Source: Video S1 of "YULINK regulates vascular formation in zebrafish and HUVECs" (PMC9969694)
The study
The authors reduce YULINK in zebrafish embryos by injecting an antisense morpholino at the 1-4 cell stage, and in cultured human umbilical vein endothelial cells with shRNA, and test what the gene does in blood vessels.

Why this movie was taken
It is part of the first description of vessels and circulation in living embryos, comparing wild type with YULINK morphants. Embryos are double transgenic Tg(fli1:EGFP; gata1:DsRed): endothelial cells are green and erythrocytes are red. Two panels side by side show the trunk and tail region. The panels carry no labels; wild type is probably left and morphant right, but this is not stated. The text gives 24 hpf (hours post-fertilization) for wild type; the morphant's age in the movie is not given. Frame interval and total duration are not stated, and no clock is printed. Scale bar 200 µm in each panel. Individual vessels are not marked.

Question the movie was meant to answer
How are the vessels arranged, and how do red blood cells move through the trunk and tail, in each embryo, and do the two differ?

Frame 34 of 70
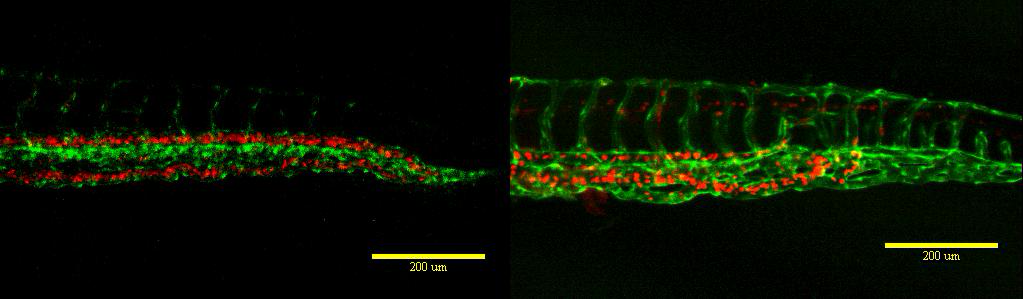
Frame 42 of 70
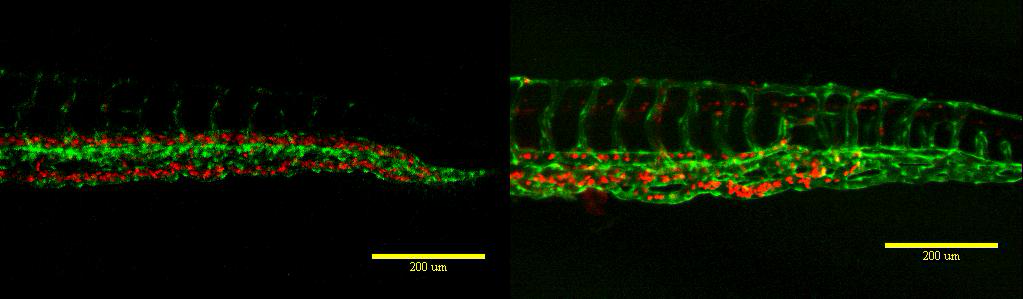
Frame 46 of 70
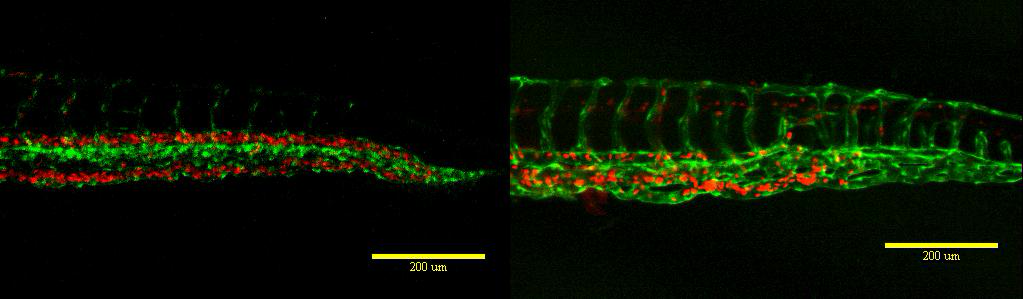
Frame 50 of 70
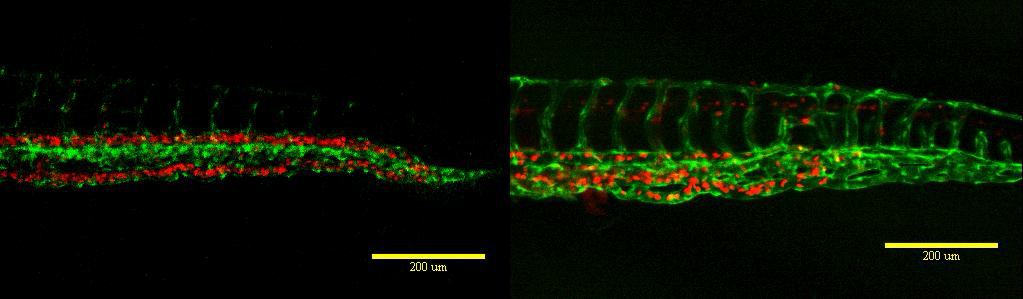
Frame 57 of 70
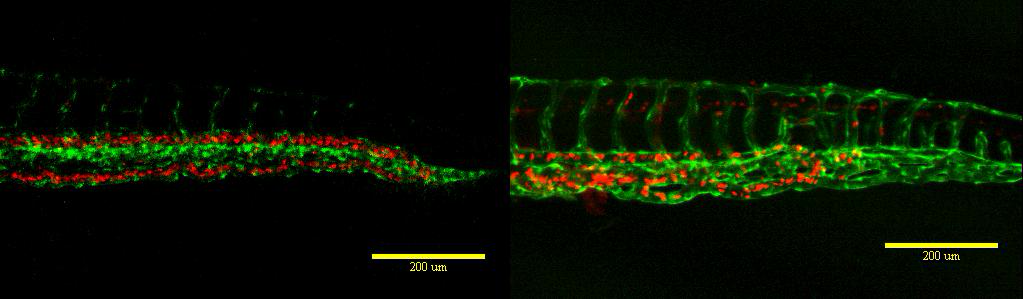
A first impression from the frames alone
One erythrocyte at the cross-link entrance nearly stops a whole side loop, then releases it. Seen: an erythrocyte sits at the same place at the entrance (clear in 38, 40, 42 and 44) while aortic cells keep moving through a full pulse. Cells already in the link and outlet crawl. The entrance cell rises in 46 and is in the link by 48, when the loop speeds up. Known: erythrocytes transiently occlude narrow trunk vessels in normal zebrafish embryos [PMC5747476]. Inference: the loop is largely in series with a single controlling inlet. Cells also linger at this entrance and corner around 60-65, so the site may be narrow, kinked or sticky rather than blocked once by chance.

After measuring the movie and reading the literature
A blood cell briefly plugs a vessel mouth
In one zebrafish embryo's tail, one red blood cell lodged at the mouth of a narrow side vessel for about one and a half pulse cycles, and the cell ahead of it almost stopped, while cells further along slowed but kept moving.

What could not be tested comes first: there is no plasma tracer, no clock, no resolved lumen width, no second movie and no usable control embryo. The cause of the halt is therefore inferred.

Red cells and zebrafish intersegmental vessels are about equally wide, so one cell can resist flow. The first reader saw a cell stop at the mouth of an odd cross-link in the right embryo, which matches the panel labelled MO in Fig. 1A.

The halt is real. The cell stays in place in every frame from 37 to 45, at 0.4 px per frame, then leaves in steps of 8 and 18 px. Repeated frames and a frozen video patch are excluded. It is one clear hold among seven tracked entries; one other lasted 4 frames and the rest 1-2.

The link ahead nearly stops: median step 1.5 px in held intervals against 11.3 px otherwise. The heart does not explain the first hold. When the vein was moving fast, 6 of 6 held link steps were at most 3 px, against 1 of 32 in other intervals. The steps all come from one event, so they show the halt is local, not that it is common.

The whole loop does not stop. Outlet steps fall from 9.8 to 4.0 px; in the first hold the outlet cell advances 30 px while the link cell advances 9. The outlet probably has another supply: the dorsal vessel joins from the left and carried cells early on. Its plasma flow during the hold is not seen.

Several results cut against a single controlling inlet. The second hold falls in a slow phase of the vein. A corner cell lingers at 63-65 without stopping its neighbours. The link slows at 48-50 with no cell held at the mouth. The link's steps hardly correlate with the vein's (0.13). Nor is the site shown to be special: a faint spot persists for 32 frames in the neighbouring x=755 vessel and may be another stuck cell.

The best account is lingering with partial plugging at a narrow fork; a stagnation point without plugging remains possible. The source text, Figs 1 and 5 and the supplement text do not report it. The process is known: PMC5747476 describes near-blocking of zebrafish intersegmental arteries, and PMC11480766 describes blocking of a daughter entry by lingering cells. What is left is one watched event in one embryo, with no shown link to YULINK.

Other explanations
1. Lingering at a stagnation point, without plugging, about 15%. For: plexus-side cells keep passing, and the corner cell at 63-65 does not stop flow. Against: link flow falls with the mouth hold.
2. Brief narrowing or wall adhesion at the inlet, about 5% as a separate cause; green signal is steady at 103-106 but lumen width is unresolved.
3. Pressure change: link and plexus are in parallel, so a local shift could stop the link and park the cell passively. About 5%; the vein is normal in the first hold, but inlet pressure is not measured. For the second hold a slow pulse phase is a serious rival.
4. Back-pressure or downstream block, about 4%: the outlet moves faster than the link, not slower.
5. Video artefact or successive cells at one spot, about 1%.

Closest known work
NEAREST: PMC5747476 (opened at passages): in zebrafish trunk, erythrocytes nearly block intersegmental arteries (both about 6 um), flow slows with each cell, and fewer cells enter an occupied vessel. Same: occlusive slowing in this vessel class. Differs: 4 dpf fish, resistance averaged per cell, no single mouth halt and release in the passages read.
PMC11480766 (opened at passages): states that lingering cells can partially block a daughter-vessel entry when vessels are narrower than cells; its own microfluidic channels were wider. Same mechanism; not zebrafish.
PMC13351919 (opened at passages): lingering at bifurcations in vivo in mammals. Same dwell; different animal.
PMC10721208 (opened at passages): zebrafish trunk flow model; says occlusion can redistribute flow.
PMC13334891, PMC12340613 (search only): brain capillary stalls.
LEFT AS NEW: one directly watched hold and release at the mouth of an abnormal cross-link, with link and outlet slowing by different amounts.

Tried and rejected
Cross-correlation velocity failed in the aorta and the left embryo (mean peak 0.15 there), so there is no control. The residence-run measure is unusable in crowded aorta and plexus (9-12 frames) and depends on threshold: the low-threshold rerun removed the claim that long dwell is unique to this mouth. Link-vein correlation 0.13 does not support pulse-gating. The second hold was dropped as independent support because the vein was slow.

